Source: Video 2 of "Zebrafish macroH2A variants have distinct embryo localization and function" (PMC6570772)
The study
The authors make transgenic zebrafish lines that express the histone variants macroH2A1 or macroH2A2 fused to GFP, and follow each protein through early development. They also examine which DNA regions the variants bind, gene expression, and the effects of knocking them down.

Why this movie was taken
It is part of the live description of the macroH2A2 line, Tg(mH2A2:GFP-mH2A2), in which the fusion protein is driven by the gene's own identified promoter region. One living embryo is filmed by confocal time lapse, in a single panel with brightfield (grey) and GFP (green, reporting the GFP-mH2A2 fusion protein) merged. No knockdown or drug treatment is described for this movie. The supplement says imaging ran from 6 to 10 hours post-fertilization (hpf). The last frame looks later than 10 hpf by its shape, so the end time is uncertain. There are 26 frames; no clock or scale bar is visible in the frames checked, and the frame interval is not given.

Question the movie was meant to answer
When and where in the embryo, if at all, can GFP-mH2A2 protein be detected over this period?

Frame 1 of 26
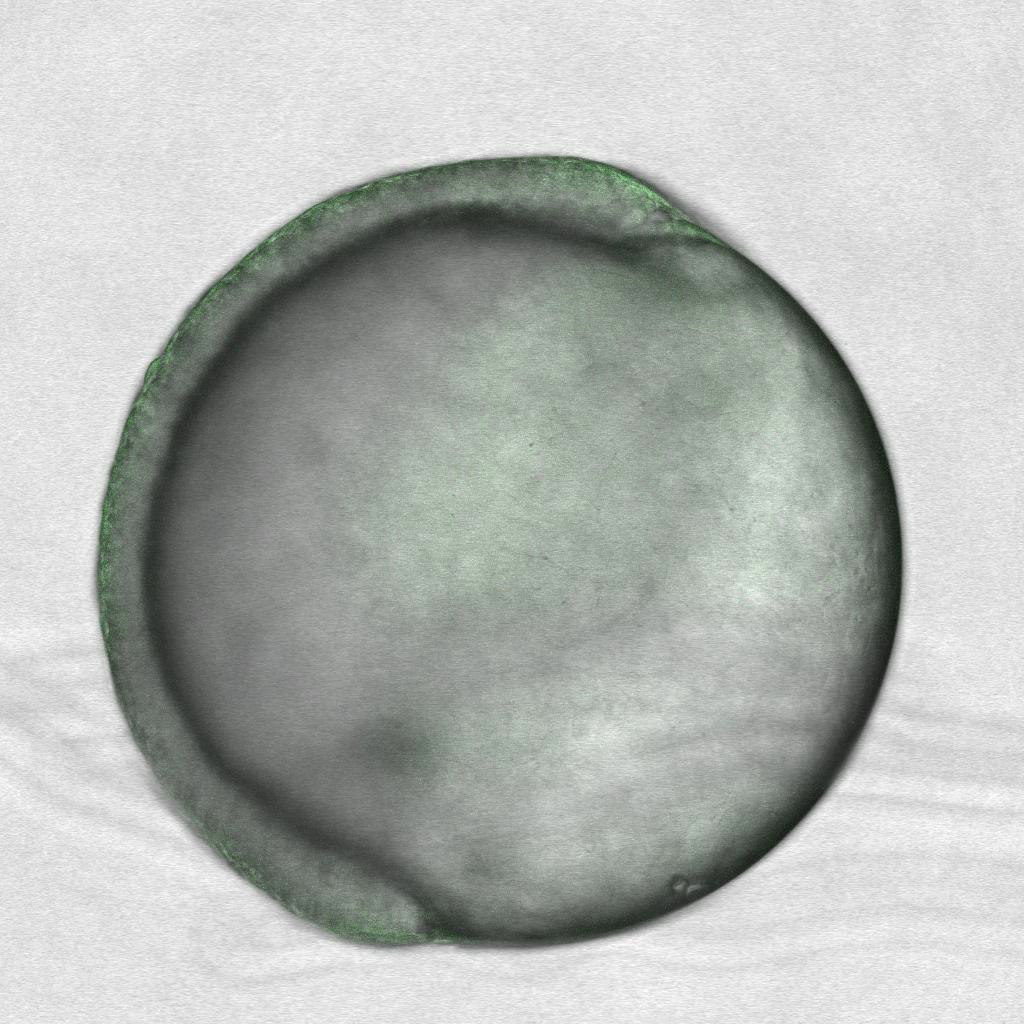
The embryo is a zebrafish in early gastrulation, a cap of cells (the blastoderm) spreading over one large yolk cell. The cap is an outer epithelium, the enveloping layer, over the deep cells that form the embryo proper; beneath lies the yolk syncytial layer, known from other work to help pull the cap toward the vegetal pole. During this epiboly, marginal cells normally turn inward to make mesoderm and endoderm, then converge dorsally to build the body axis.

MacroH2A2 replaces ordinary H2A in some nucleosomes and, in other systems, often marks repressed chromatin and stabilizes differentiated states. Because its own promoter drives the GFP fusion here, the movie asks when and where the protein accumulates; incorporated protein should label nuclei.

The blastoderm now covers a little under 60% of the yolk, and its thickened margins fit a germ ring near shield stage, about 6 hpf. Both visible margins are thick, so this view does not show which one, if either, is the dorsal shield. No distinct nuclei stand out in GFP. The faint, grainy signal along the outer blastoderm may be low fusion protein or background, and the diffuse haze over the yolk is probably autofluorescence, so clear expression is not yet established.

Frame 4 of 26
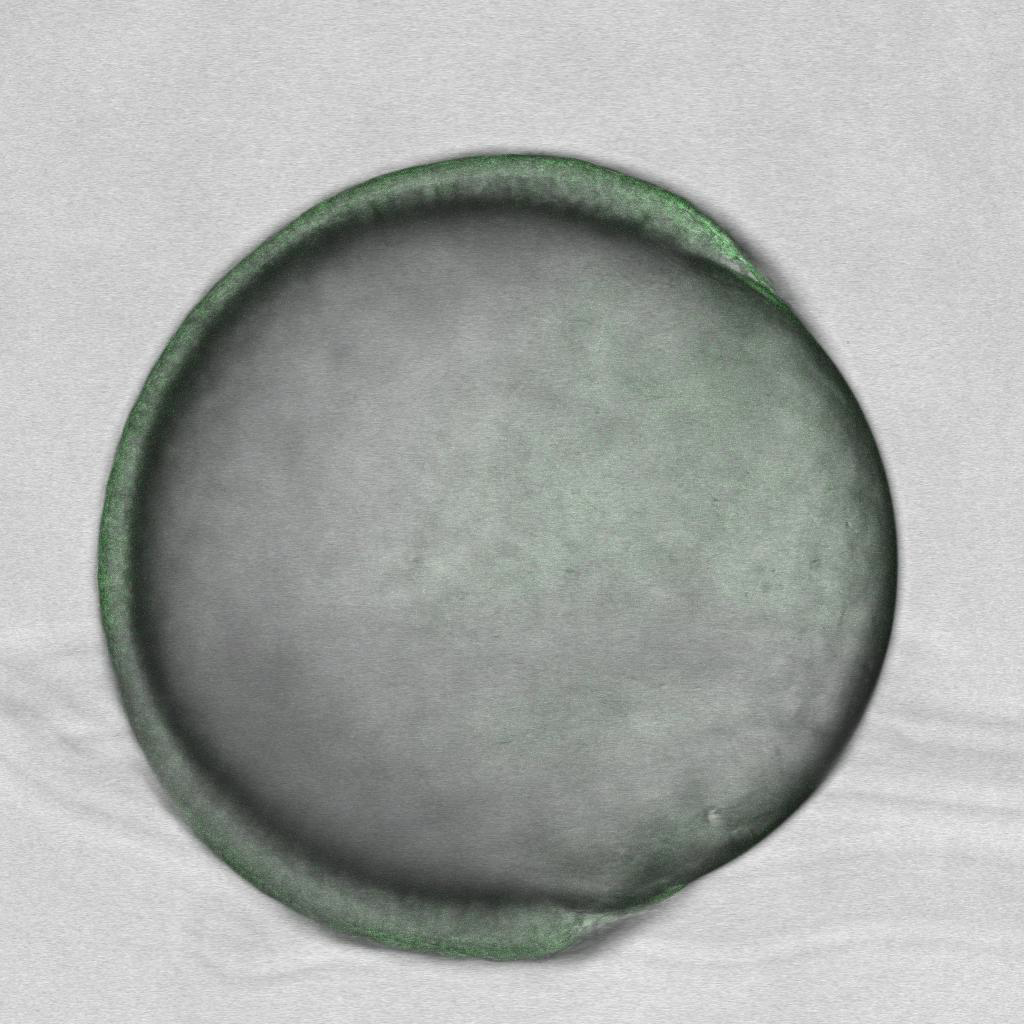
The blastoderm is well into epiboly, spreading over the yolk as its deep cells probably intercalate radially, trading thickness for area. Both margins have moved steadily vegetalward, raising yolk coverage from about 60% to 75%, while the cell layer has thinned, especially over the animal pole. A thin leading wedge runs ahead of the thicker margin, fitting enveloping layer cells attached to the yolk syncytial layer, which in other work is pulled vegetally by an actomyosin band. The lower margin advanced farther, though slight rotation of the embryo could contribute. Neither margin can yet be called dorsal with confidence.

Coverage of about 75% normally corresponds to roughly 8 hpf, so three frames probably span an hour or more, and the movie may run well past 10 hpf.

GFP looks somewhat more even through the blastoderm, but no nuclei resolve, and thinning or the dimmer brightfield could produce this. GFP-mH2A2 accumulation remains unproven.

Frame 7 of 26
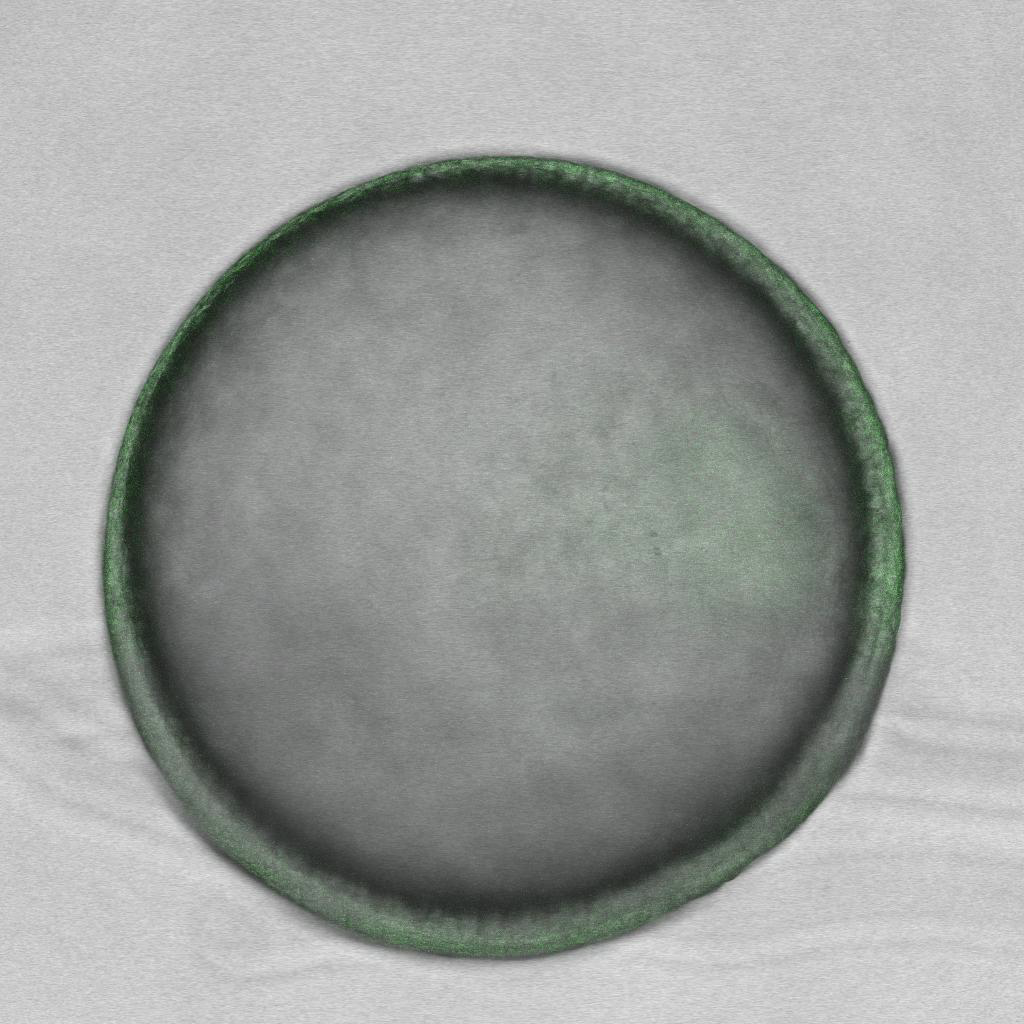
The blastoderm has essentially finished epiboly: the two margins have met across the vegetal yolk, and embryonic tissue now forms an unbroken ring in this optical plane. A small opening above or below it cannot be excluded. The thick lower margin advanced as a blunt lip while the upper side sent a thin sheet over the vegetal pole, and the last gap closed between frames 6 and 7. In other work, an actomyosin ring in the yolk syncytial layer constricts once the margin passes the equator, drawing the attached enveloping layer shut like a purse string; that probably acts here.

Tissue is now thinner near the former animal pole and thicker along the lower and vegetal sides, perhaps reflecting convergence toward the axis, though rotation could contribute.

Closure normally falls near 10 hpf, so the remaining frames probably extend into segmentation.

GFP follows the tissue and looks locally stronger in the closing margin, but without discrete nuclei; tissue packing or autofluorescence could explain it, so GFP-mH2A2 remains unproven.

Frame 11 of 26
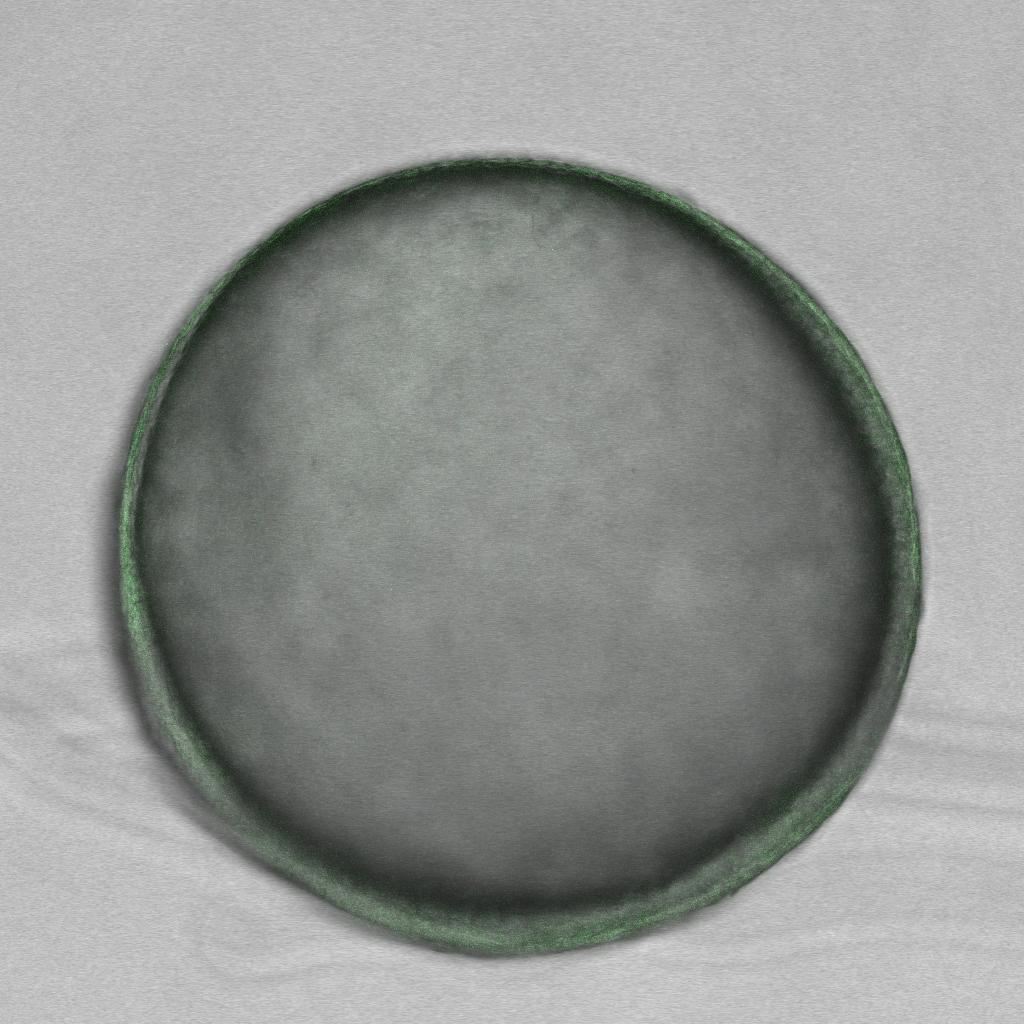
With epiboly complete, the embryo is redistributing its cells, most likely by convergence and extension: lateral cells move dorsally and intercalate into a narrower, longer axis. The covering tissue keeps thinning along the upper vegetal flank through frame 11, while the lower arc stays thick, making it a plausible dorsal axis. The lower flank on the animal side also develops a blurred outer bulge, perhaps early head tissue lying partly out of focus. Rotation could explain some of this, and no somites or clear head and tail ends are visible, so bud stage or slightly later is a reasonable guess.

The tissue looks more layered, possibly enveloping layer over deep cells.

GFP in the vegetal tissue falls to about half its level at closure, while the lower arc stays nearly constant. The bright closing margin was therefore brief, more like crowded tissue than lasting accumulation of the fusion protein. The haze over the yolk fades as tissue covers the vegetal side, then returns weakly toward the upper animal side. The yolk also glows in the companion macroH2A1 movie, so autofluorescence dimmed by overlying tissue remains plausible. No nuclei resolve, and GFP-mH2A2 accumulation remains unproven.

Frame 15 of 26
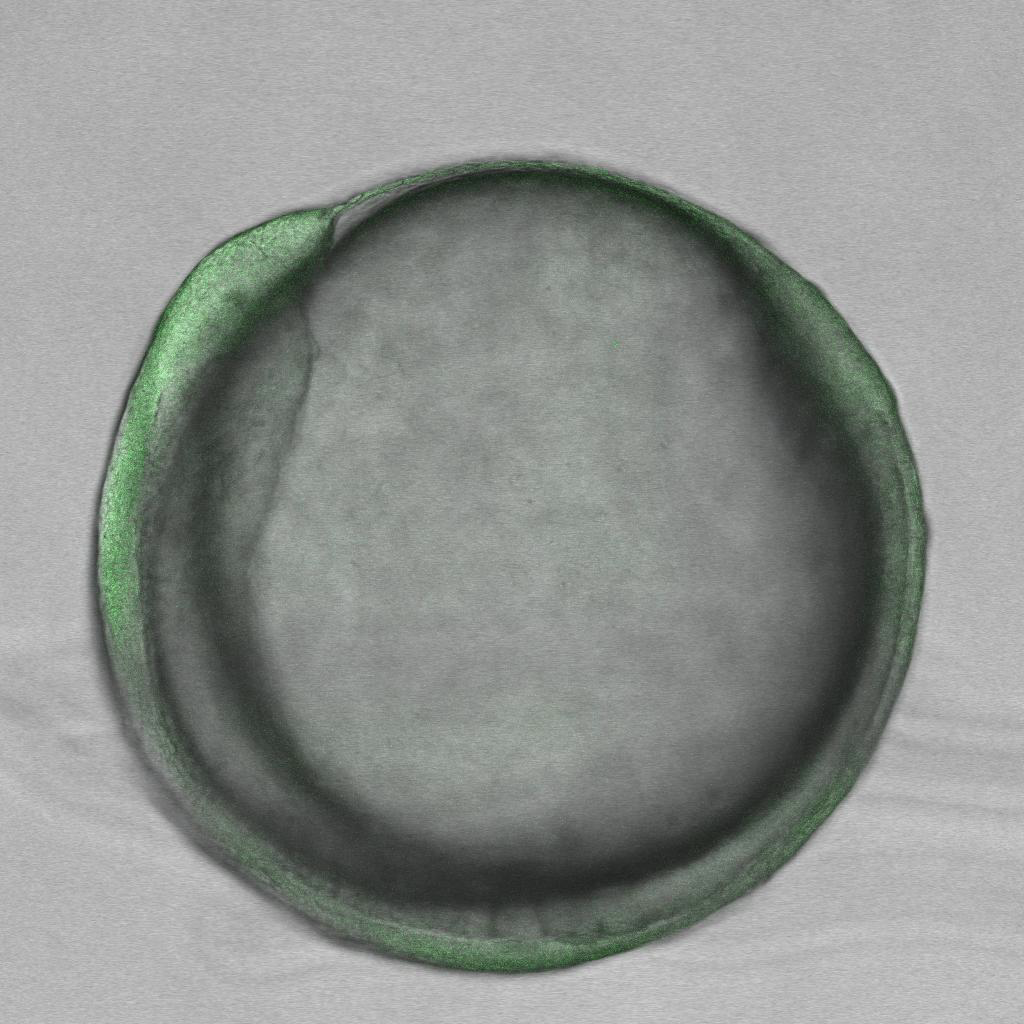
The embryo is building its head and tail at opposite ends of a trunk wrapped around the yolk, so segmentation has begun. On the former animal side, the front tissue swells from a thin wedge into a blunt lobe whose tip advances over the yolk, fitting the polster and forebrain rudiment. A stretched surface epithelium bridges from the tip to the yolk. The opposite upper flank thickens into a probable tail bud. Convergence, extension and brain thickening likely drive this, but the abrupt change between frames 11 and 12 suggests that rolling also brought the axis into plane.

This layout strengthens the dorsal reading of the lower arc, where transverse lines appear by frame 13 and bound about three blocks by frame 15, fitting the first visible somites.

GFP now rises clearly in the head, more than threefold since frame 11, to nearly twice the level of the brightest part of the similarly thick lower trunk, so tissue thickness alone explains it poorly. GFP-mH2A2 accumulation there is now plausible. Because the rise starts in the same frames in which the head rolls into plane, it does not date the protein's first appearance, and with nuclei unresolved, tissue optics or autofluorescence could contribute.

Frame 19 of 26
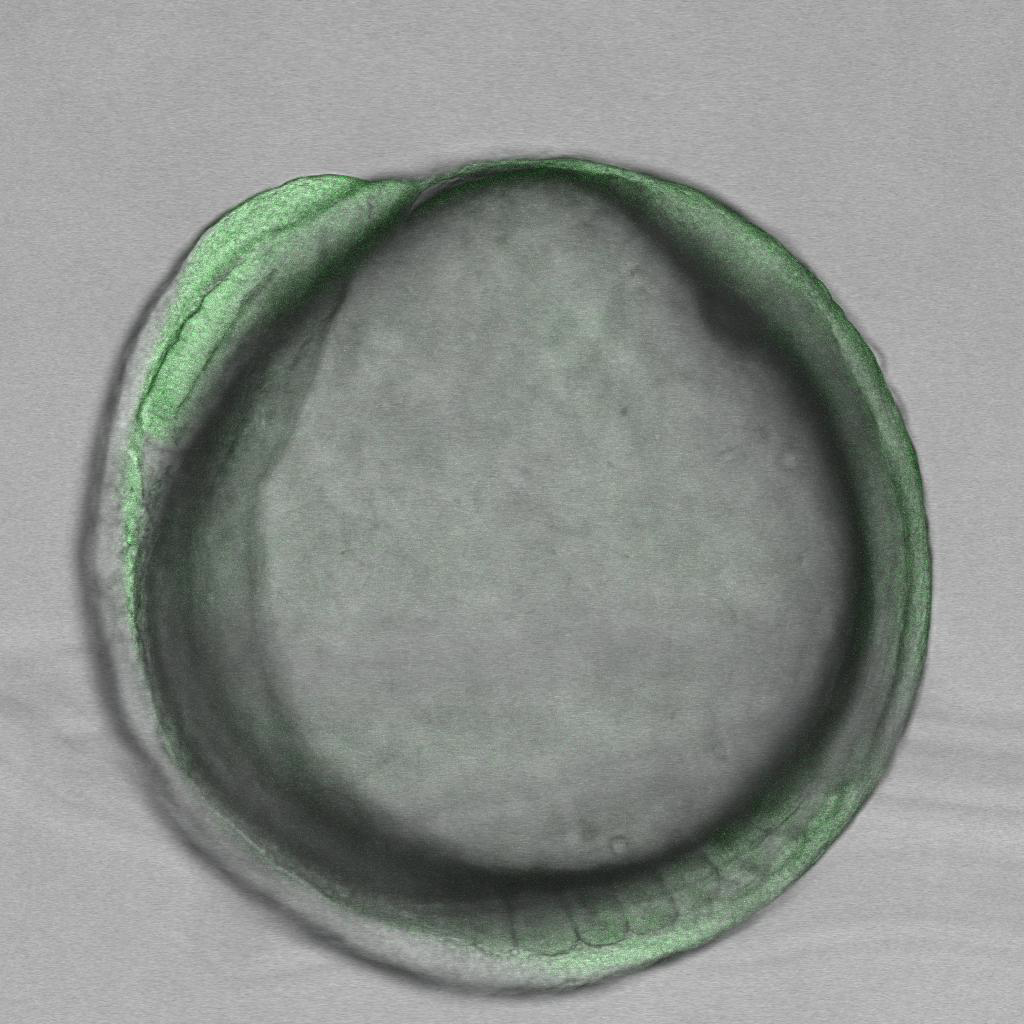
The embryo is now subdividing its axis: the trunk mesoderm is segmenting and the head is forming distinct rudiments. The few blocks seen earlier have become a clear row of about seven or eight somites, with newer furrows appearing toward the tail. In other work, a segmentation clock and retreating FGF/Wnt signals set where each boundary forms, roughly every 30 minutes, so the embryo is probably near 13 hpf, or later if the first somites lie out of section. The tail bud also thickens, and a dark swelling starts to show on its yolk side.

In the head, a cleft appears by frame 17 and sharpens, bounding a smooth lobe with an abrupt posterior end. This is probably the optic primordium separating from the forebrain. The embryo also seems to roll, since a blurred, GFP-poor rim grows outside the head and trunk; there, missing signal more likely means tissue outside the confocal section than absent protein.

GFP stays strongest in the head, on both sides of the cleft, but has nearly levelled off there, while it strengthens modestly in the tail bud and around the somites. Broad GFP-mH2A2 accumulation is therefore more likely than head-restricted expression, though nuclei remain unresolved.

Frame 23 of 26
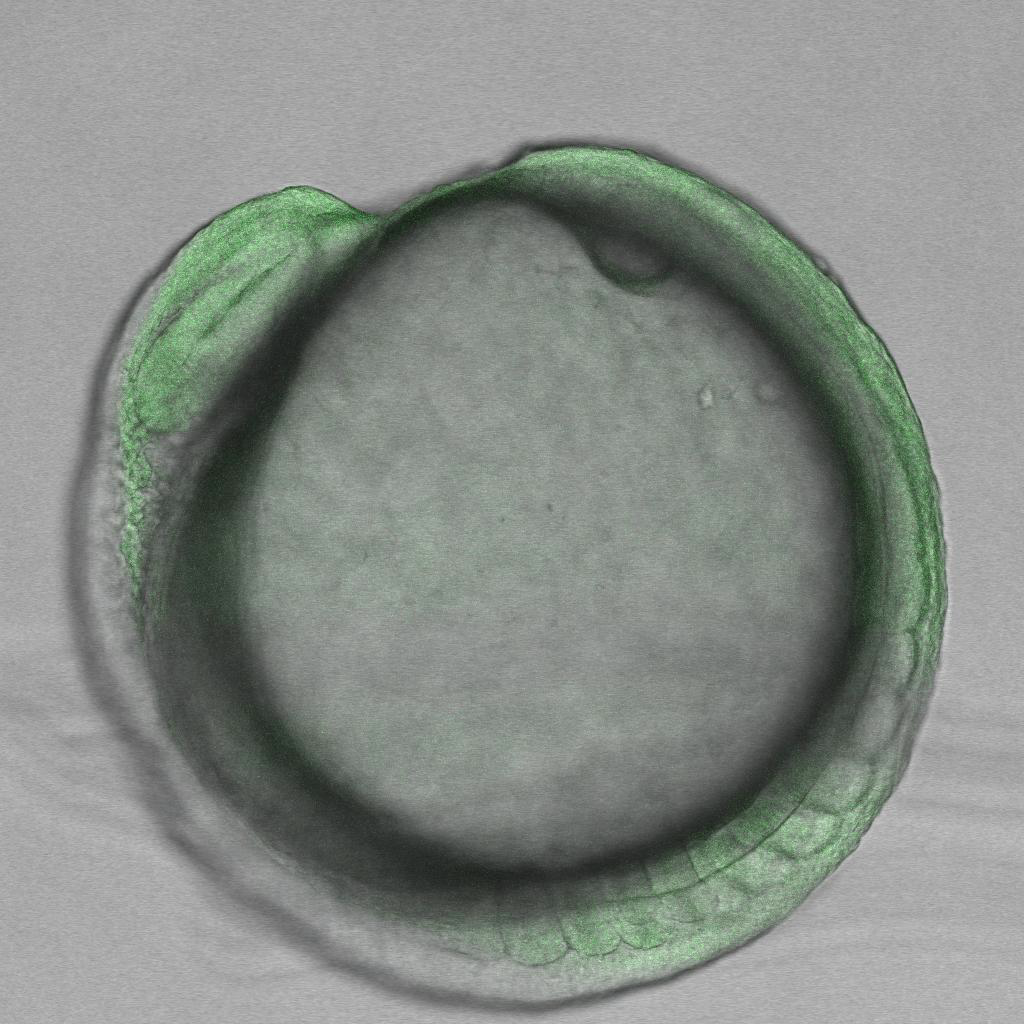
The embryo is extending its tail while adding somites in head-to-tail order. The row has grown from seven or eight visible blocks to about eleven, close to one new block per frame at the tail end, although rolling may have brought some into view. At the zebrafish pace this suggests about 14.5 hpf, well past the stated 10 hpf, and a frame interval near half an hour. The tail bud has become blunt and advanced toward the head, probably through continued convergence and extension.

Beneath the tail bud, the swelling opens from frame 20 into a rounded, clear-centred dome pressing into the yolk. Its position and fluid-filled look fit Kupffer's vesicle, whose lumen is open by the six-somite stage in other work (PMC10212091) and whose cilia drive the flow that sets left-right asymmetry. This strengthens the tail bud identification. The optic lobe persists as the head tip rounds up, and a sharp slit now runs along its length, probably the space between its two epithelial layers.

GFP brightens in the tail bud and posterior trunk and now extends through the somites, while the head hardly changes, so a general rise in image brightness does not explain it. This supports broad GFP-mH2A2 accumulation. A focus shift may contribute, and nuclei still do not resolve.

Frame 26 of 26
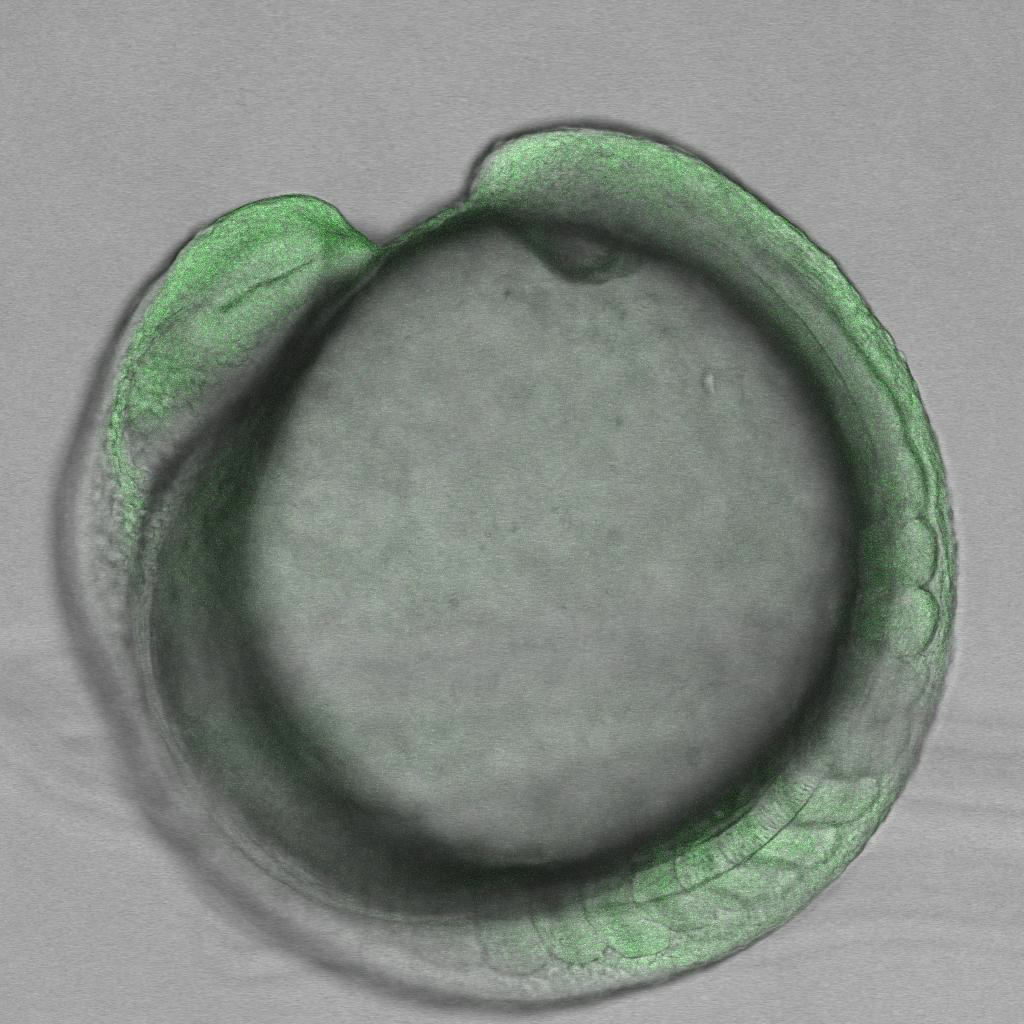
The embryo is raising its tail bud from the yolk while the trunk keeps segmenting. The bud's gently sloping front becomes a steep, rounded face and advances toward the head, probably as axial extension piles up cells ahead of later tail outgrowth. The putative Kupffer's vesicle travels with it at nearly constant spacing and size, strengthening that identification and suggesting that its rapid expansion has slowed.

Rounded somite blocks sharpen along the posterior trunk as about three more are added, one per frame, for roughly fourteen in view. That suggests about 16 hpf, or later because anterior somites may lie out of section. Between the blocks and yolk, a finely cross-striated strip fits notochord cells flattening into a stack, the stack-of-coins arrangement known from later zebrafish embryos (PMC2359734).

GFP rises only slightly in the head, tail bud and somites, so the signal is now nearly steady, and the dim gap along the trunk is probably out of section. GFP-mH2A2 therefore most likely accumulates broadly after gastrulation, but its onset stays unclear: nuclei never resolve, and no non-transgenic embryo shows the autofluorescence level.

